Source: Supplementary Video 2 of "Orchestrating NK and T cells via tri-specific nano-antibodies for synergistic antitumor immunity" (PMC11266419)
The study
The authors attach three monoclonal antibodies, against PDL1, 4-1BB and NKG2A, to an albumin/polyester nanoparticle. This particle, Tri-NAb, is designed to bind NK cells, CD8+ T cells and tumor cells, and they test what it does to each.

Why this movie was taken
NK and T cells also carry PDL1, so the particle could link immune cells to one another. Here CD8+ T cells (probably mouse spleen cells; not restated for this assay) are filmed with Tri-NAb (10 μg/mL per antibody) and no tumor cells. CFSE labels the T cells green. Propidium iodide, added before imaging, marks dead cells; the legend calls it red, but the second colour in the frames looks magenta, presumably the same dye, and white where it overlaps green. Single panel from a high-content confocal imager, 15 frames, taken within a 6 h observation period; frame interval and scale are not given, and no clock is visible in the frames supplied.

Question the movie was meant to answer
How do CD8+ T cells behave towards each other in the presence of Tri-NAb, and does their live or dead staining change over time?

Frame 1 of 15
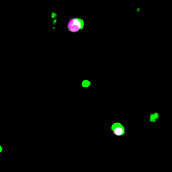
CD8+ T cells normally kill by holding a target at a synapse and delivering perforin and granzymes. Tri-NAb, which is unlabelled here, could bring two T cells together because each may carry its receptors: PDL1, 4-1BB (mostly induced by activation) and NKG2A (on a subset). It could also simply bind several receptors on one cell. With no tumor cells present, the film asks whether T cells stay apart, cluster or harm one another. CFSE attaches covalently to proteins in both cytoplasm and nucleus (PMC6446909), while propidium iodide reaches nucleic acids only once the membrane fails.

The T cells are sparse, and death is already present at the start. Two CFSE-labelled bodies carry strong propidium iodide signal, so those membranes failed before this frame and the movie cannot show what caused it. In the lower one, a compact, rounded dye-filled body sits off-centre within the CFSE; this could be a condensed nucleus in one dead cell or a dead cell against a live one. The upper one, mostly propidium iodide with CFSE along one side, is equally ambiguous. The slightly oval cell between them excludes the dye and stands alone, so it is probably alive. The ragged CFSE-positive pieces, beside the upper body and near the lower one, are probably fragments or damaged cells. No clear live-to-live contact is visible yet.

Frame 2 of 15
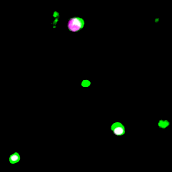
Loose cells are being carried along passively while the settled ones stay put. The ragged CFSE-positive body, the small fragment and a cell entering from the edge all shift in roughly the same direction. The entering cell has a propidium iodide-filled centre, and a dead cell cannot crawl, so fluid flow or drift explains this better than T cell migration. Any contact that such drift produces would not by itself show attraction.

In the entering cell, a CFSE rim surrounds the dye, as expected for one dead cell with a stained nucleus and protein-bound CFSE still inside. Only its edge was in view before, so this is not a death witnessed here.

The ragged body still excludes the dye but has become two-lobed; it may have tumbled or changed shape, so I would now leave open that it is a living cell. The central cell also still excludes the dye, and both dead bodies keep their arrangement. No new contact has formed.

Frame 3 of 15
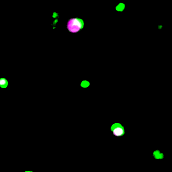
Drift is still changing which T cells are in view, while the settled cells neither approach one another nor change their dye state. The ragged CFSE-positive body has travelled roughly three of its own widths, the faint fragment has moved a shorter way in broadly the same direction, and a new oval cell has come in upstream of them. That newcomer excludes propidium iodide and is probably alive, but its arrival says nothing about attraction to the dead body nearby.

A cell with a propidium iodide-filled, off-centre nucleus now sits at the side edge. It probably drifted in already dead, while the dead cell seen last time probably left past the bottom edge, where a CFSE rim remains; with this spacing between frames I cannot prove either identity. Neither is a death witnessed here.

The ragged body keeps its lobes but has turned, which favours tumbling over active shape change. The central cell still excludes the dye, so Tri-NAb has produced no visible pairing or new killing yet.

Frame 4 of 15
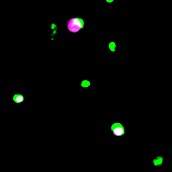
The loose T cells and debris are still being carried, now by unequal amounts, and no cell has joined another or changed its dye state. The propidium iodide-filled cell that was cut off by the side edge now lies fully in view about two diameters further in, assuming it is the same cell. Its stained nucleus has switched to the opposite side of the CFSE-labelled cytoplasm, so this dead cell is probably rolling.

The oval, dye-excluding cell has probably made the largest move, several cell lengths past the dead upper body, and now has a small projection at one end. That could be a trailing tail of a motile T cell, but turning in the flow would also show a different outline, and its identity is uncertain at this spacing. The beaded fragments beside the upper body move together in the same order, so they are probably tethered remnants of one damaged cell. In both frames the oval cell lies more than three cell diameters from the upper corpse, so no contact is seen that could test whether Tri-NAb can hold a living cell to a dead one.

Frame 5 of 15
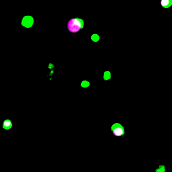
The drift is bringing dye-excluding T cells closer together, but none has yet joined another. The oval cell has come within roughly one and a half cell diameters of the settled central cell. The beaded remnants, the rolling dead cell and probably the cell that was at the top edge all moved in broadly the same direction, so this approach does not need crawling or attraction. The oval cell has also lost its projection, which weakens my earlier suggestion of a motile tail. The remnants kept their order over a long move, supporting a physical tether.

A larger, round, dye-excluding CFSE-labelled cell has arrived. It could be an activated blast, which would be more likely to carry 4-1BB, but swelling could also enlarge it; a focus effect is less likely, since its neighbours are sharp and it covers about twice their area. Another propidium iodide-filled cell at the top corner entered already dead. The central cell still excludes the dye and both settled dead bodies keep their places and propidium iodide, so Tri-NAb has still produced no visible bridging or new death.

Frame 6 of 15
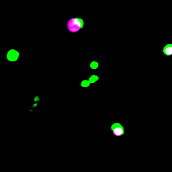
Two dye-excluding T cells have now made the first clear live-to-live contact: the oval cell abuts the settled central cell through a narrow junction. Its path also departs from the drift. The large cell and the tethered remnants were carried together over a long distance, while the oval cell moved much less, mostly sideways toward its neighbour. The drift alone therefore explains this last step less well: the oval cell may have crawled it, and the blunt projection on its far side could be a trailing uropod. It may instead have drifted in and been caught.

Tri-NAb could bridge receptors on the two membranes, but ordinary integrin adhesion or chance contact would look the same, and one frame cannot show whether they hold. Neither cell admits propidium iodide, so contact has not visibly caused killing. A small round dye-excluding cell has come within a cell diameter of the pair, largely along the drift, without touching it.

Both settled corpses keep their propidium iodide, but in the stained part of the upper one CFSE has fallen to about half its frame 3 level at similar focus. Labelled protein is probably leaking through the failed membrane; bleaching may contribute, as the remnants dimmed by about 30%.

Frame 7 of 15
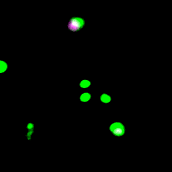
The first T cell contact has not held: all three dye-excluding cells in the central group are now separate, with clear gaps between them. The settled central cell has kept its place, while the oval and small round cells have moved on, though I cannot tell which is which. Both went broadly along the drift that carried the tethered remnants and the large cell, so flow may have pulled the pair apart, or a crawling cell may have let go. Either way, any Tri-NAb bridge or integrin adhesion was too weak or too brief to keep them together. T cells often touch briefly and part, so this looks more like chance contact than stable crosslinking.

All three cells still exclude propidium iodide, so contact has left no visible membrane damage so far. Both settled corpses show weaker dye and broader CFSE together, with softer edges, which suggests a focus change rather than membranes resealing.

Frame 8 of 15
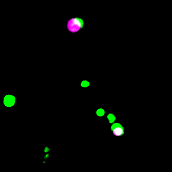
Both mobile dye-excluding T cells have moved away from the settled central cell toward the lower corpse, and one now extends a blunt projection whose tip reaches the corpse's edge. Only a faint dip in CFSE, with no dark gap, separates them, so the two membranes are touching or too close to tell apart. The projection points toward the corpse and along the drift, so it could be a leading protrusion of a motile cell, but a bleb or an irregular cell turned by flow would look the same. The other cell follows without touching; the remnants and the large cell at the side also moved in broadly the same direction, so drift can explain most of the travel, including the narrower gap between the two T cells.

Strong propidium iodide signal and sharper edges have returned in both settled corpses together, supporting my focus explanation and arguing against new deaths. The remnants again show the same beads in the same order as before the blur, so they are still joined rather than breaking up. All the intact dye-excluding cells keep propidium iodide out, so the earlier contact has produced no visible killing.

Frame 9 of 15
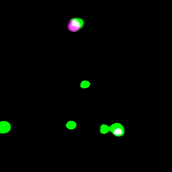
One dye-excluding T cell is now joined to the lower corpse, while its companion has left by about three cell diameters. The joined cell is probably the one whose projection reached the corpse in the last frame; it has swung around the corpse's side and moved about half as far as the large cell, as a held cell would. If so, this contact has been kept, or remade, over two successive frames.

A CFSE-labelled bridge, a little under half the cell's width, links the two. An adhesive uropod, a membrane strand or Tri-NAb bridging could form it, but edges have softened and CFSE has broadened in both corpses again, and at this focus two rounded bodies that merely touch would merge into the same neck. Contact is therefore well supported, a specialised neck is not.

The departing cell travelled mostly sideways while the large cell moved mainly toward the bottom edge, so uniform drift no longer explains the motion; crawling or uneven flow could. Which cell left is inferred from position.

The partner was already stained, so this contact did not kill it, and the attached cell still excludes propidium iodide. The remnants are gone, probably carried out of view.

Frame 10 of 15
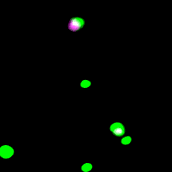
The T cell's connection to the lower corpse has broken without leaving visible damage. Assuming the nearest cell is the same one, it has let go and moved around to the corpse's opposite side, where a narrow gap now separates them. The corpse has the same outline as before the cell arrived, including the blunt corner on the side where they met, so no membrane left behind by the contact can be made out. The gap, under half a cell diameter, stays visible although this frame is no sharper than the last, so blur alone cannot have bridged a space this wide there; real contact followed by release is more likely.

The cell has stayed within a cell diameter of the corpse, but it was not held still: it moved about two and a half cell diameters, as far as the large cell, and its probable companion went farther still. It and the companion also share a sideways shift. Flow around the settled body could therefore explain the new position without a tether, as could crawling; identities are inferred from position.

Tri-NAb might contribute to such short-lived adhesion, yet neither of the two contacts seen so far has become a lasting one. Every intact cell still excludes propidium iodide, including the central one, so no new death is visible.

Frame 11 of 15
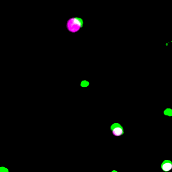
The last T cell near the lower corpse has left it, so the brief attachment did not develop into lasting adhesion. The dye-excluding cell now cut off by the bottom edge is probably this one. That route broadly follows the large cell's drift, so flow could have carried it away, though crawling may have contributed. The corpse's outline is the one it had before the encounter, and no strand links it to another cell, so the contact has left no visible residue.

A dye-excluding cell, a propidium iodide-filled cell and some small CFSE-labelled fragments have appeared at the side. The stained cell probably drifted in already dead, although with this spacing I cannot exclude that a cell died between frames. Both settled corpses have sharpened and brightened in propidium iodide together, again fitting refocusing. The central cell still excludes the dye and stands alone, so Tri-NAb is not visibly gathering these sparse T cells, and no death can be traced to contact.

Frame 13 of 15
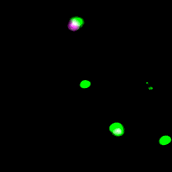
The remaining loose T cell is being carried past the settled cells without meeting them. It and a pair of CFSE-labelled fragments first came inward and then swung back toward the side edge, moving toward the bottom edge throughout. Fragments cannot crawl, so a shared change of course points to flow that shifts direction, even though they travelled farther than the cell. The cell briefly showed a small bump and is now a smooth oval, too little to indicate motility. The two fragments swapped order but stayed close, so they may be joined by membrane and tumbling.

The stained cell in the corner and the cells at the bottom edge have gone, probably carried out of view, leaving fewer chances for Tri-NAb to bridge anything. The central cell remains alone and dye-excluding. Propidium iodide has dimmed in both corpses while every intact cell looks broader and smoother, again fitting focus rather than recovery or swelling. No new contact or death is visible.

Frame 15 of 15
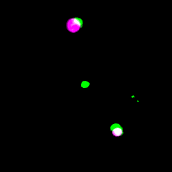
The movie ends with the T cells still dispersed and no death witnessed. The last loose cell has left, probably past the nearby side edge, while the two CFSE-labelled fragments first shifted slightly the opposite way and then drifted inward toward the lower corpse. That divergence weakens my earlier reading of one shared flow: uneven flow could explain it, as could crawling by the cell. The fragments came together end to end, then separated and swapped order but stayed close, supporting a flexible membrane link.

Propidium iodide has strengthened in both corpses as their CFSE areas narrowed, and the central cell's outline tightened too, again fitting refocusing rather than further death or shrinkage. The central cell still excludes the dye, so its membrane is intact, and it has stayed put, probably adherent but not migrating.

In this field, then, Tri-NAb produced neither lasting T cell clusters nor visible mutual killing. With so few encounters and no untreated comparison, weak or rare bridging cannot be excluded.

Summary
CD8+ T cells sample neighbours through brief contacts and normally kill only after recognition, by releasing perforin and granzymes at a synapse; ordered lipids and exposed phosphatidylserine protect them from their own perforin (PMC6881447). Tri-NAb could add a bridge if facing cells carry its receptors. CFSE marks the cells, and propidium iodide stains those whose membranes have failed.

Two settled bodies were already stained in frame 1, and the central cell excluded the dye throughout. In frames 2-5, loose cells and debris mostly drifted, and other stained cells entered. In frame 6 an oval cell touched the central cell; by frame 7 they had separated. In frame 8 the projection of a dye-excluding cell reached the lower corpse, and in frame 9 probably the same cell was joined to it; they were apart in frame 10, and the cell had left by frame 11. By frame 15 only the central cell, the two settled bodies and small CFSE-labelled fragments remained. Propidium iodide dimmed and recovered in both settled bodies together as all outlines blurred and sharpened, which fits focus changes. Separately, the upper body lost CFSE while staying stained. The frame interval is unknown; only if the frames span the 6 h evenly would it be about 26 min, so a contact seen in one frame need not be momentary.

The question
The movie answers partly. With Tri-NAb present, these CD8+ T cells stayed dispersed: the one clear live-to-live contact (frame 6) was gone by frame 7, and the contact with a corpse (frames 8-9) was gone by frame 10. No tracked cell changed from excluding propidium iodide to taking it up; the central cell shows this best, from frame 1 to 15, including after contact. The stained cells were already dead in frame 1 or probably entered dead, though one arriving at frame 11 is uncertain. Sparse cells, drift, uncertain identities, unlabelled Tri-NAb and no untreated control mean that weak bridging, rare killing or prior toxicity cannot be excluded. Dispersal may partly reflect low density: in the paper's companion movie with NK cells and Tri-NAb, several CFSE-labelled T cells gather in a loose chain, some touching, in the last three frames, with no propidium iodide signal in view.

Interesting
1. A T cell apparently stayed on the lower corpse for two frames (8-9) and then let go. Contact is moderately certain; the neck between them may only be two touching outlines merged by soft focus, and the corpse's outline afterwards matches that before contact. Integrins, exposed phosphatidylserine or Tri-NAb could have held the cell. Faster z-stacks with a membrane dye, annexin V blocking and labelled Tri-NAb, compared with untreated cells, would test this.

2. The upper body's propidium iodide-filled part is wider than the whole central live cell and mottled, while the lower body's is compact (frames 1, 4, 15). CFSE in that part fell by about half between frames 3 and 8 at matched focus and was lower still in frames 11-15, more than in the drifting remnants (about a quarter by frame 8). Leakage through a failed membrane is likely, with some bleaching possible. The two may have died differently, by necrotic swelling and by apoptosis with late leakage, or the upper body may be two cells. The difference is clear; its cause is uncertain. A caspase reporter, a nuclear dye, a bleaching control and imaging from before death would separate these.

3. One dye-excluding cell has about twice the area of other intact cells in the same frame, both in sharp focus (frame 5) and in soft focus (frame 10), so focus is a weak explanation. It may be an activated blast with more 4-1BB, which is induced by activation (PMC8674279). Confidence is good for size, low for activation. Live 4-1BB and CD25 staining, with Tri-NAb binding measured against cell size, would test it.

